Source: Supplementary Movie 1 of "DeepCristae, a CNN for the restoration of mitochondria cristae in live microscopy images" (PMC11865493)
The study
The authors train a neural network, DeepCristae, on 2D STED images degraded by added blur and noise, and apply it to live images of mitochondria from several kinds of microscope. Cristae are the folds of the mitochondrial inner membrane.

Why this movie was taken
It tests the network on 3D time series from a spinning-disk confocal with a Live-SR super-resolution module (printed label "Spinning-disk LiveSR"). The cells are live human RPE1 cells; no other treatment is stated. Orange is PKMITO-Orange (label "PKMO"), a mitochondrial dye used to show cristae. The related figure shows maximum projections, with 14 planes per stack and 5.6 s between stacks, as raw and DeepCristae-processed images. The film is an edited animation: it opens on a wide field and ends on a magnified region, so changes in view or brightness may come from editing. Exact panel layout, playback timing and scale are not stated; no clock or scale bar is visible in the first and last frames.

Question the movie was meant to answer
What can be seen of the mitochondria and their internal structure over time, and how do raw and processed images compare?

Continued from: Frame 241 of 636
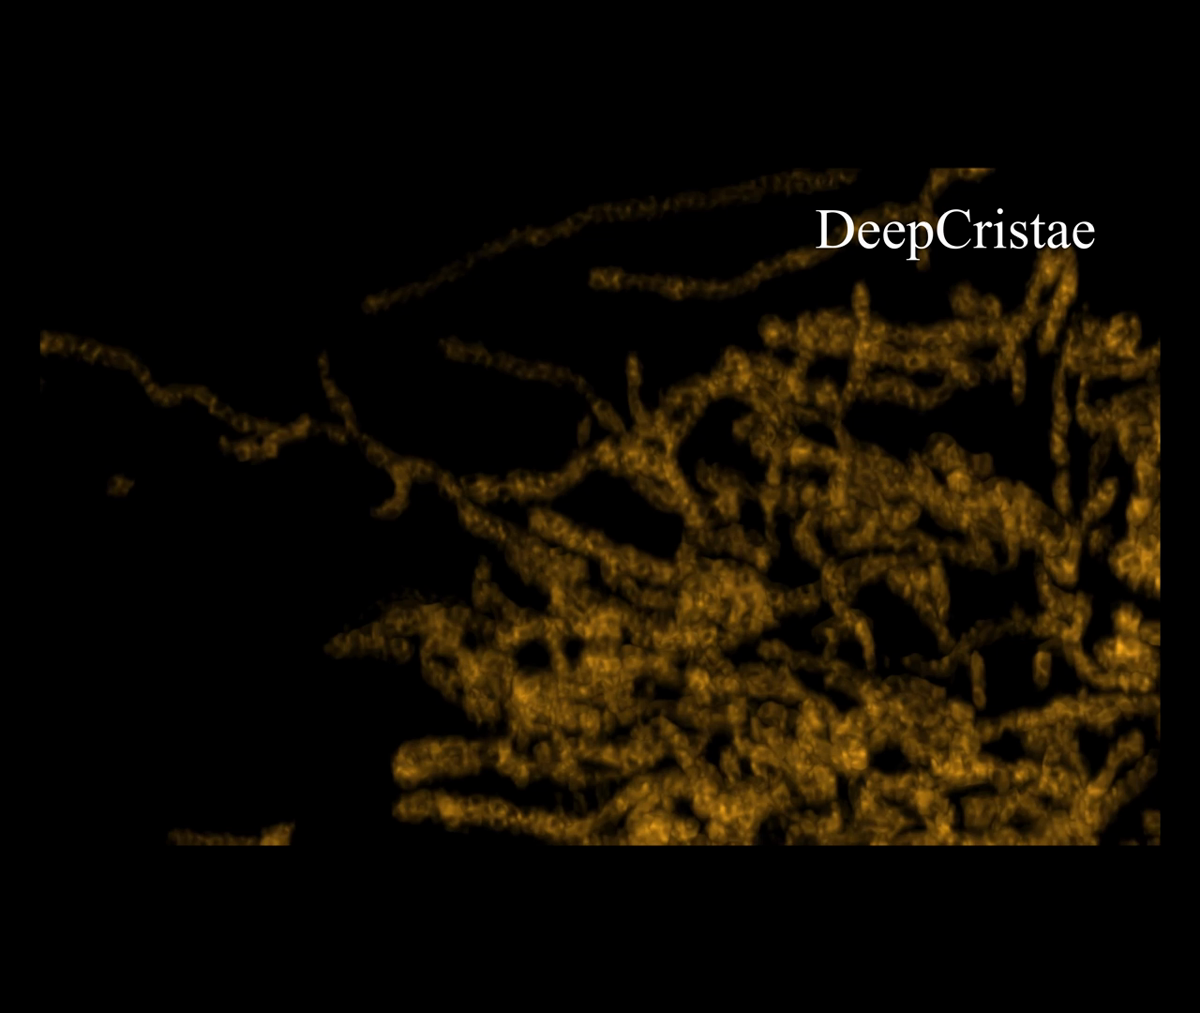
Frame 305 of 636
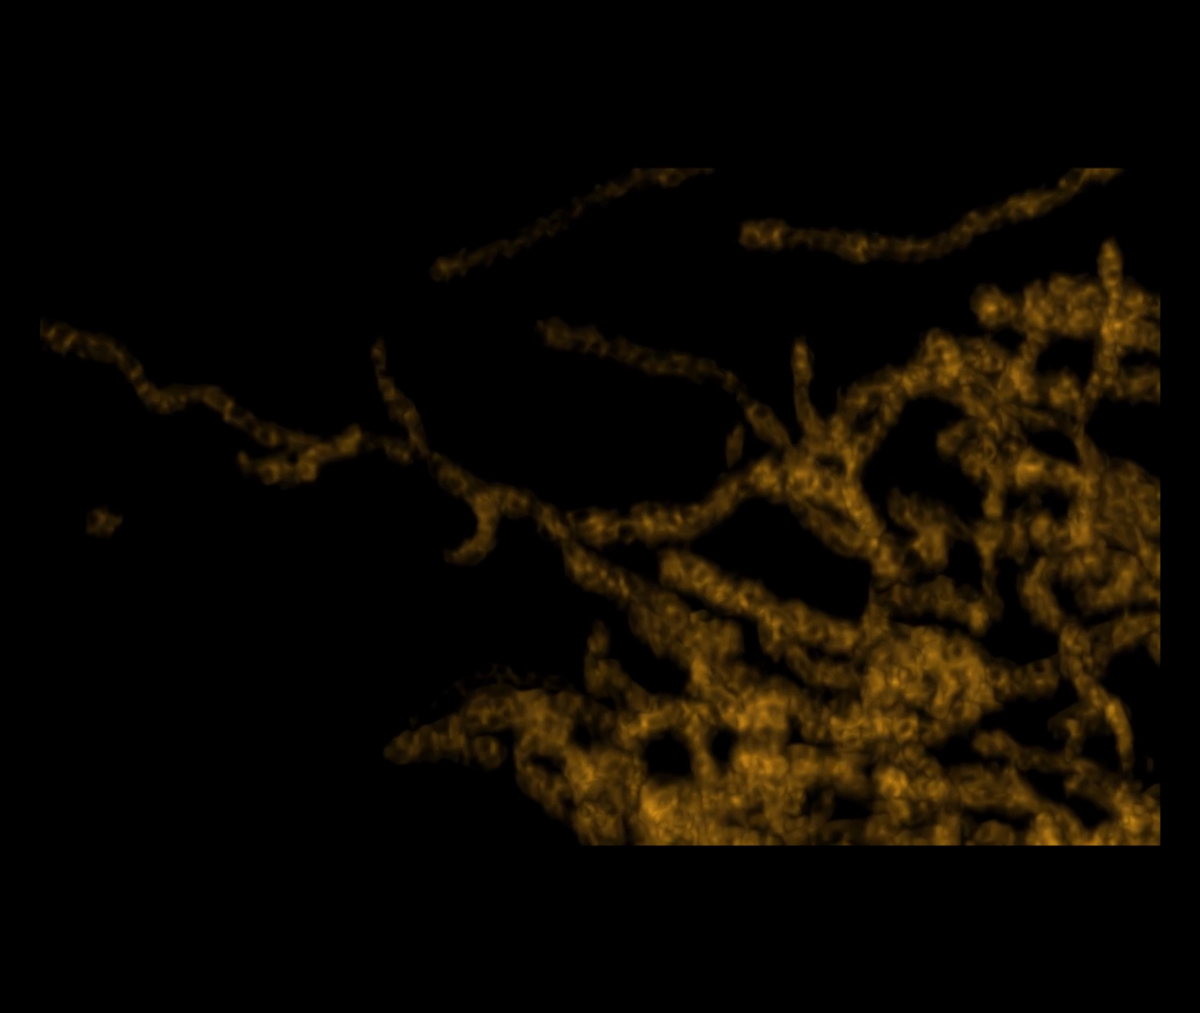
The mitochondria do not visibly remodel. The outgoing tubule, its branches, the isolated spot and the rounded cluster keep their shapes and spacing as the view enlarges evenly. The patches inside the tubules also stay in place. Because cristae in other live cells can rearrange within seconds [PMC7603527], the film is probably still holding one time point.

The straight rod running toward the rounded cluster now shows small dim pockets enclosed by PKMO-rich borders, in places almost ladder-like. Cristae crossing a tubule with matrix between them could produce this, although DeepCristae may shape the finest detail. The rounded cluster contains curved, mesh-like bands, which fit coiled or overlapping tubules or one swollen mitochondrion.

The outgoing tubule I treated as continuous has a faint break near its side branch, so it may be two mitochondria meeting end to end, or one with a dim stretch. The faint specks fringing the crowd follow a smooth, dim band that the unprocessed view also showed. They are therefore probably one thin or out-of-focus mitochondrion that processing breaks into dots, rather than fragments.

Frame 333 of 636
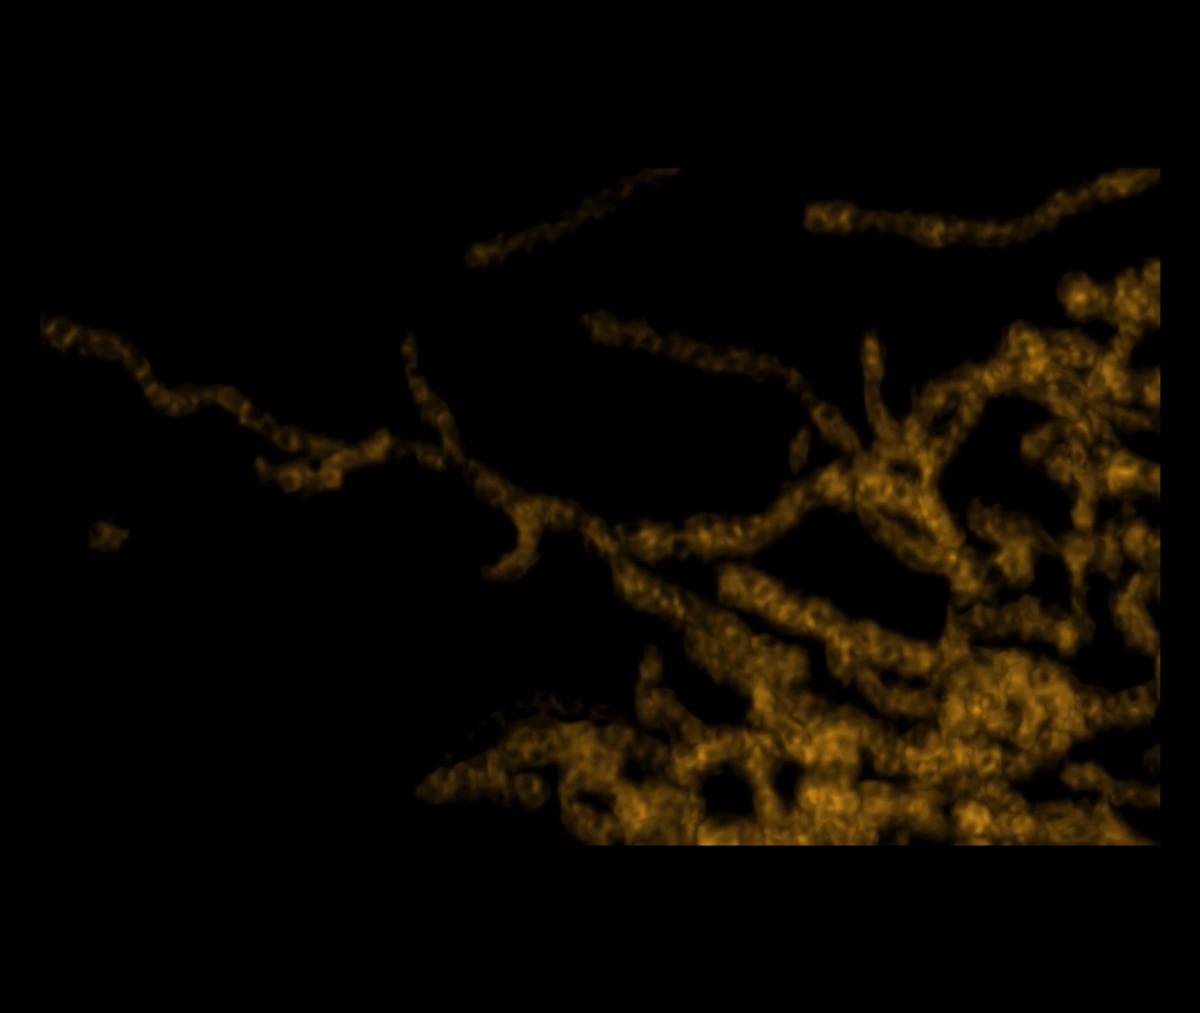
The mitochondria again show no visible remodelling. The straight rod, the outgoing tubule and the isolated spot keep their shapes and relative positions, and the patches inside them persist as the view enlarges evenly. This persistence is not evidence that cristae are stable, because the film is probably still holding one time point.

The straight rod now shows a row of rounded dim pockets bordered by PKMO-rich rims. The pockets could be matrix between groups of cristae, with the inner boundary membrane contributing to the rims along the sides. In other cultured human cells, cristae often lie about 100 nm or less apart, so such coarse pockets probably do not mark every gap between single cristae.

Where several tubules converge above this rod, they surround a small unlabelled opening. This site is therefore probably not one simple branch point: it could be a small fused loop or tubules crossing at different depths.

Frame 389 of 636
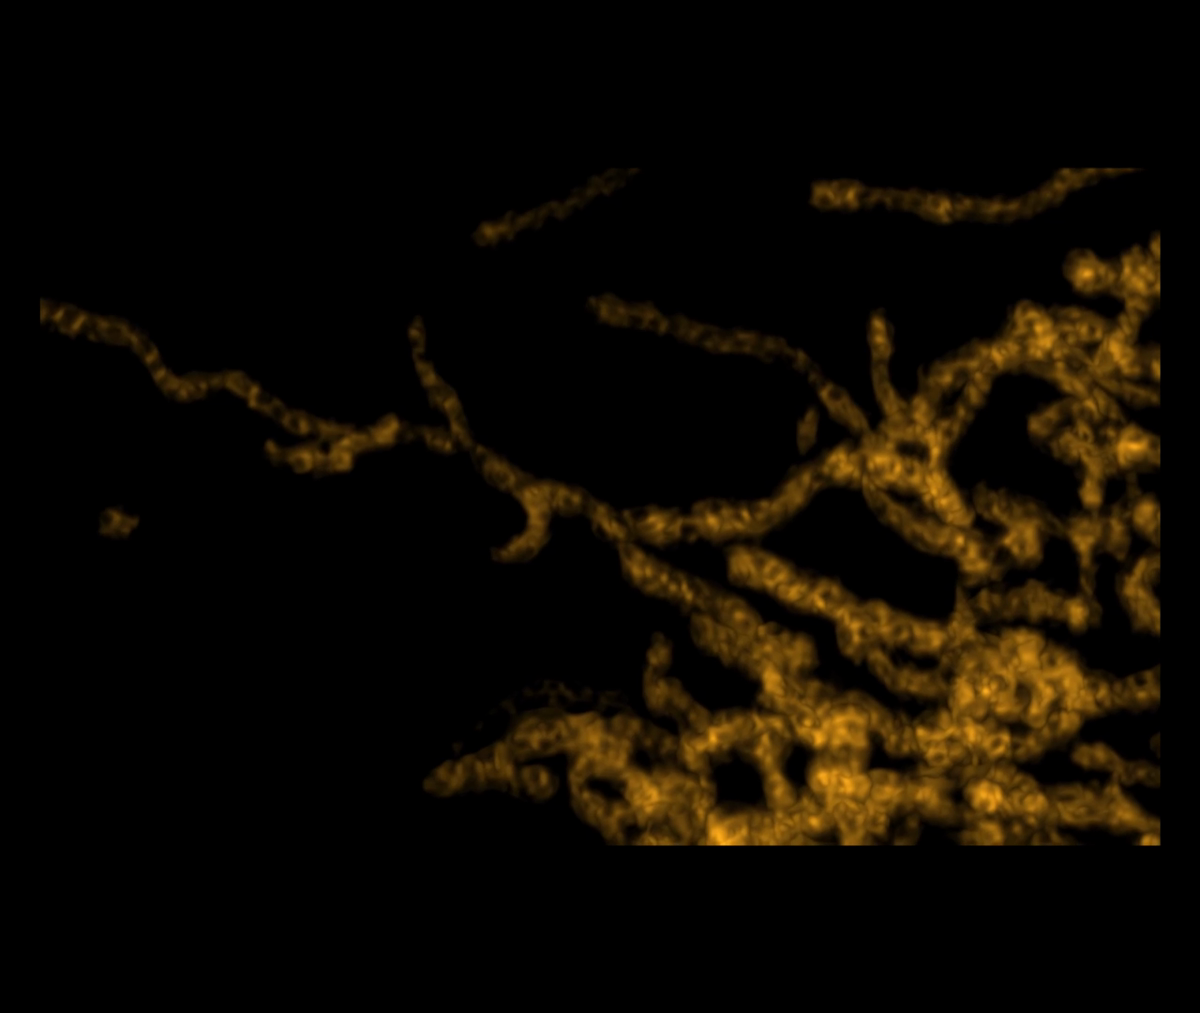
The mitochondria do not visibly move, fuse or divide. Their signal rises gradually and together, from the thinnest outlying tubules to the dense tangle, which points to a display change rather than PKMO uptake or rising membrane potential.

The mitochondria shift slightly and unevenly while keeping their internal patches, so the viewpoint is probably tilting around a 3D rendering. This helps to separate organelles in depth. Below the outgoing tubule, two mitochondria that seemed joined side by side now show a clearer dark boundary, so they may simply lie one above the other. At the convergence above the straight rod, the dark slit between two limbs widens by about a fifth and darkens while the small opening keeps nearly the same size. The two limbs are therefore probably separate along the slit, at least partly at different depths, but the opening could still be a small fused loop.

The rounded cluster keeps its curved bands and off-centre dim pocket, still compatible with coiled tubules or one swollen mitochondrion. Its fine lines cannot be assigned to single cristae.

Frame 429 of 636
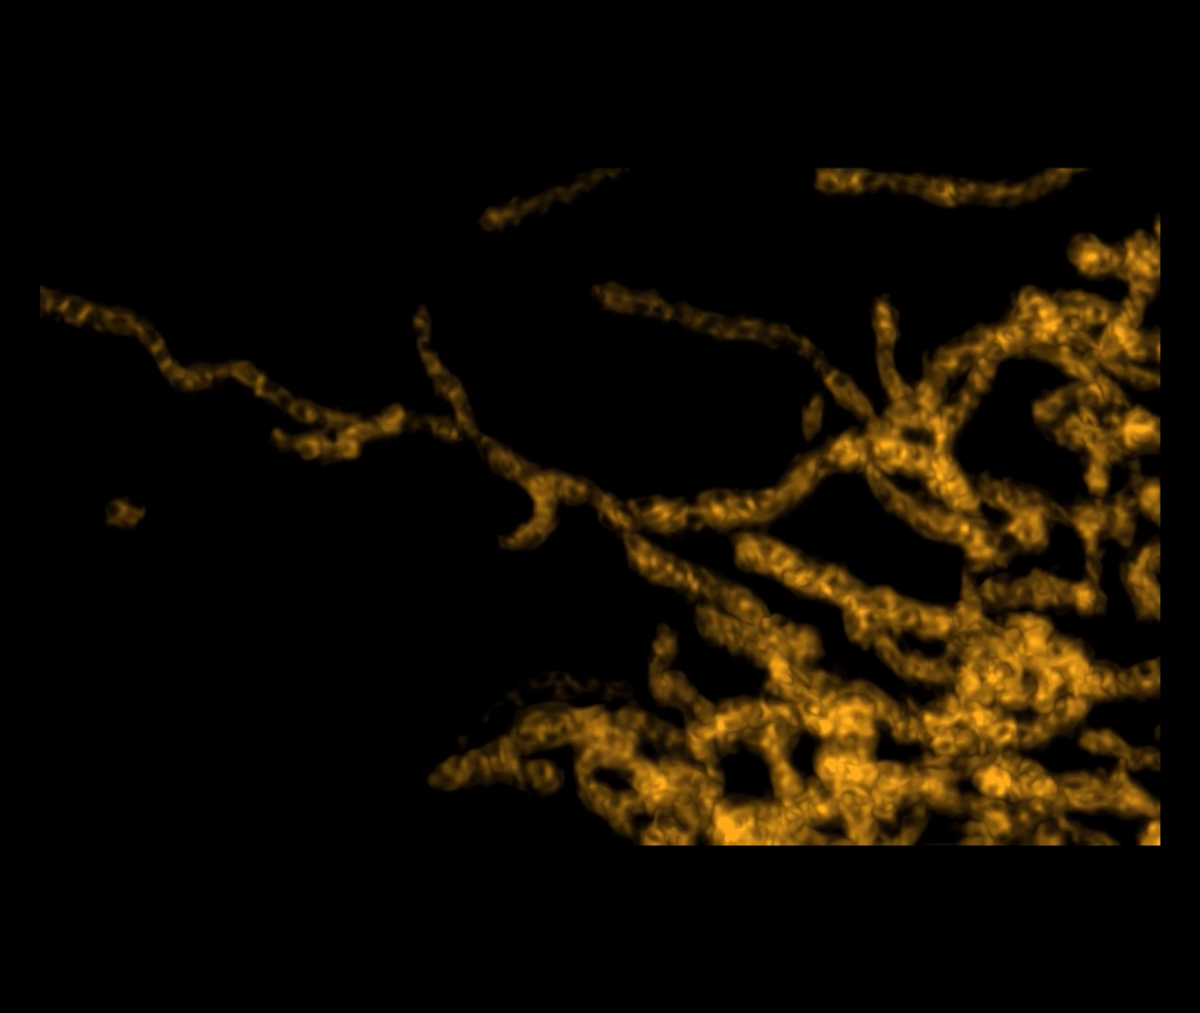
The mitochondria do not visibly remodel: the side branches, the isolated spot and the patches inside the straight rod all persist, and no tubule separates or joins. Positions shift smoothly and by different amounts across the network, as a tilting 3D view of one time point would produce. The brighter, crisper PKMO signal is again shared by all mitochondria, so it does not report a gain in membrane potential or cristae.

The changing angle tests the places where mitochondria overlap. In the rounded cluster, the off-centre dim pocket keeps almost the same width and looks slightly darker against its surroundings, so it still fits either one swollen mitochondrion with a cavity or a space between coiled tubules. The opening in the convergence remains, so a small loop there is still possible. The faint bridge between the straight rod and the limb above lies where the unprocessed view also held dim PKMO signal, so processing alone did not create it. It may be a thin connection, or a dim tubule crossing behind.

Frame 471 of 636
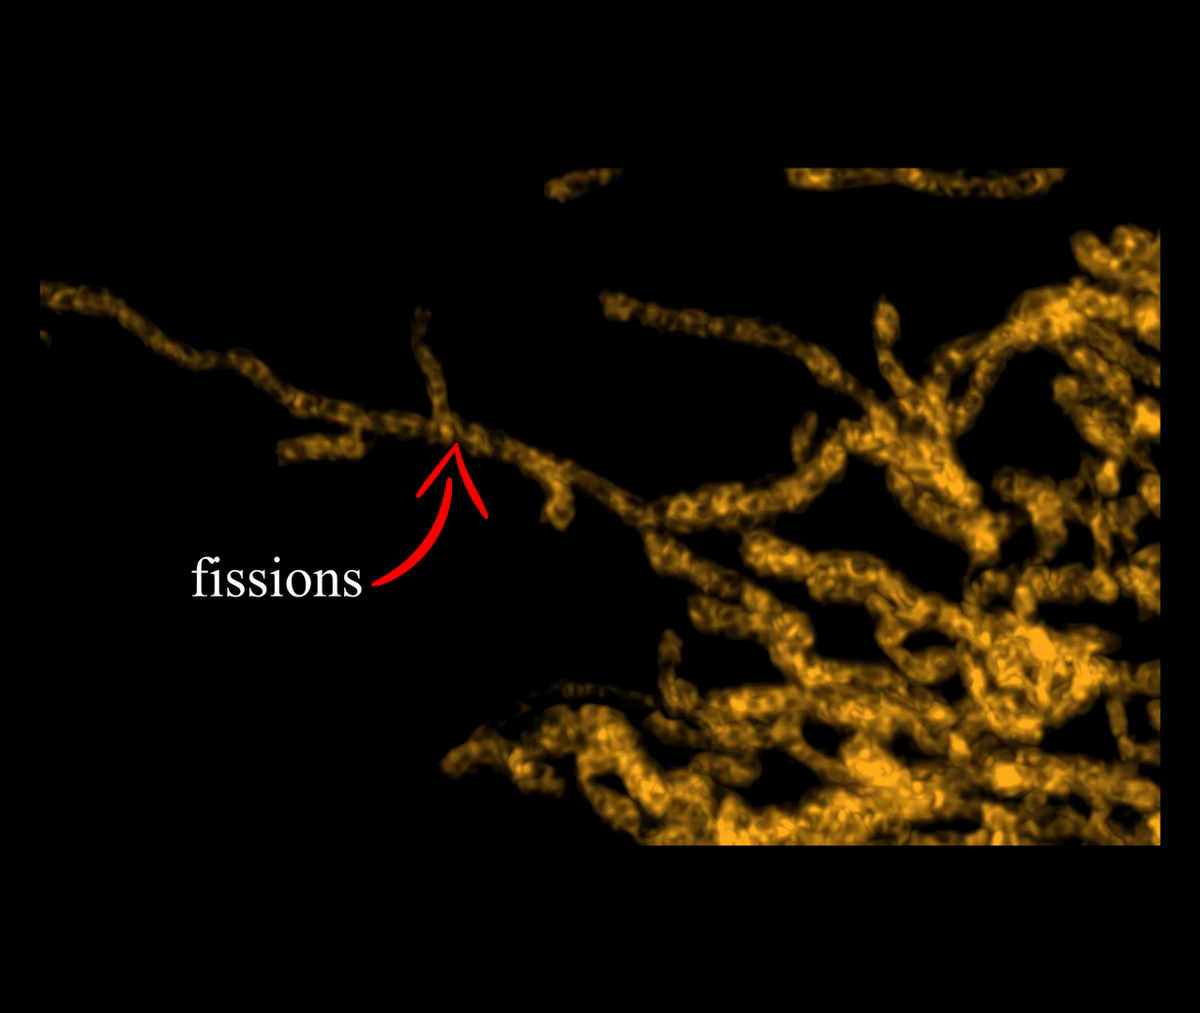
The mitochondria are now visibly moving and changing shape, so the film has left the held time point. At the branch point marked by the authors, the outgoing mitochondrion parts and then joins again. The outer arm, linked until now only by a faint stretch, withdraws and leaves a clear gap for three successive stacks, roughly 11–22 s if every 5.6 s stack is shown. The upper branch meanwhile stays continuous with the inner part. A thin link then reappears, and all three arms meet at a PKMO-filled junction. Fission followed by fusion would explain this, a sequence known in HeLa cells [PMC3359327], but ends parting from a loose contact and touching again would look similar. Drp1 and mitofusins are unlabelled.

The isolated spot travels outward by more than its own width in one stack interval and leaves the magnified region, as a very short mitochondrion carried by a motor, perhaps kinesin, would. The hooked side branch straightens, briefly extends and shortens again, while the outgoing tubule loses its kinks.

At the convergence, the opening closes as its limbs come together, which weakens the fused-loop reading. Internal patches also change between stacks, though noise and processing may contribute.

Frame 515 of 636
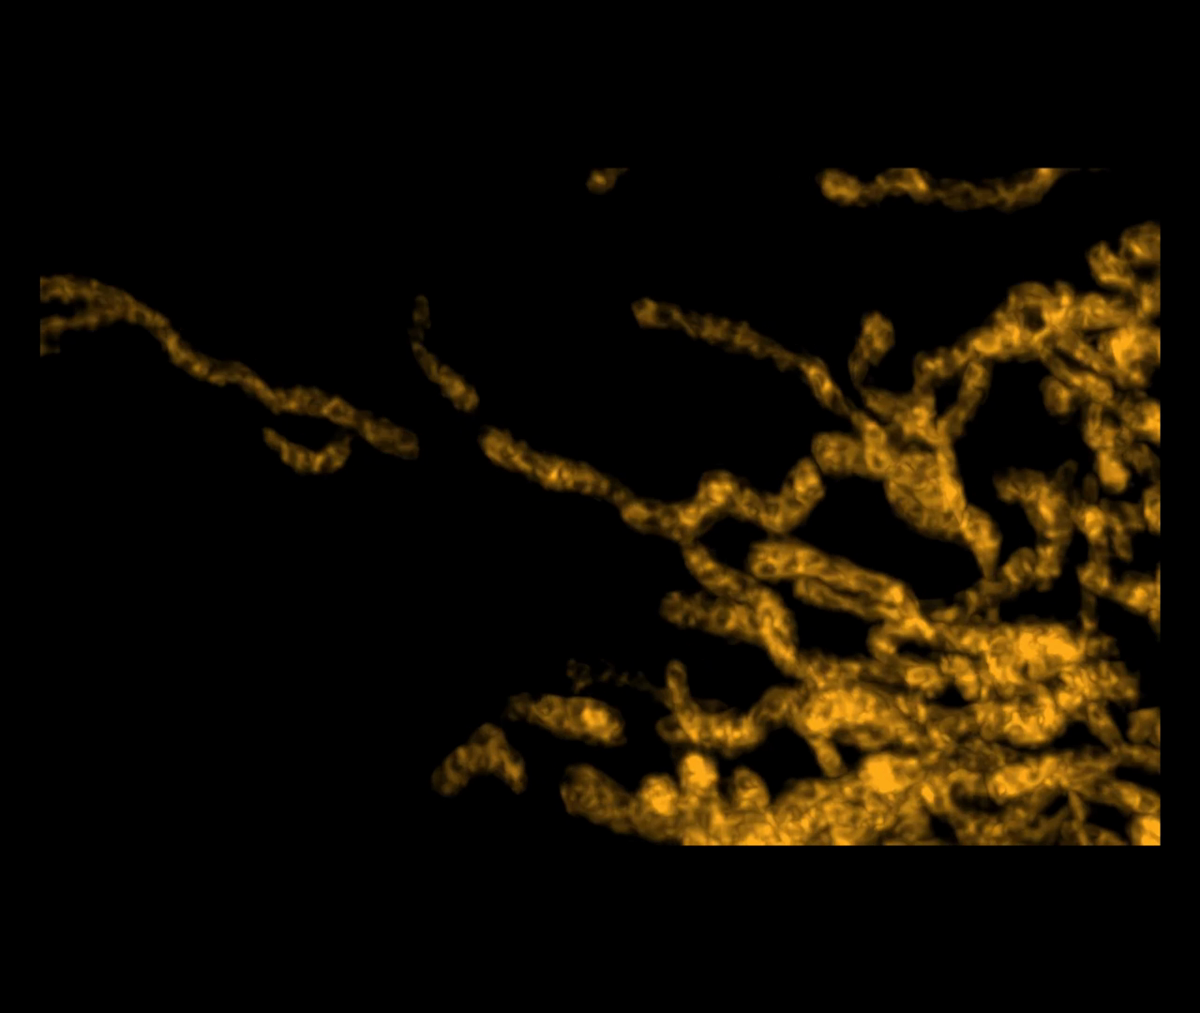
The outgoing mitochondrion now divides at its branch point, in two steps. The inner arm thins to a thread and separates first. The upper branch, which had stayed with the inner part during the earlier gap, now goes with the outer part. Its base then leans back toward the inner end and detaches too, about three stacks later (some 17 s at 5.6 s per stack). Three pieces remain, with widening gaps between their ends. This supports the authors' fission label, because a mere loss of signal would not explain separated, independently moving ends. Drp1 constricting each arm is the likely mechanism, and motor pulling could help, but none is labelled. PKMO stays close to the cut ends, so labelled inner membrane reaches them; the dye is a poor real-time gauge of potential [PMC9907107].

The inner piece also loses contact with the convergence at its far end, extends back to touch it, then buckles into a zigzag, as a flexible tubule under changing forces might. Its short stub shrinks into it. A second mitochondrion enters alongside the outer piece and touches it. Near the lower margin, the arched mitochondrion resolves into separate pieces, by fission or as overlapping organelles move apart.

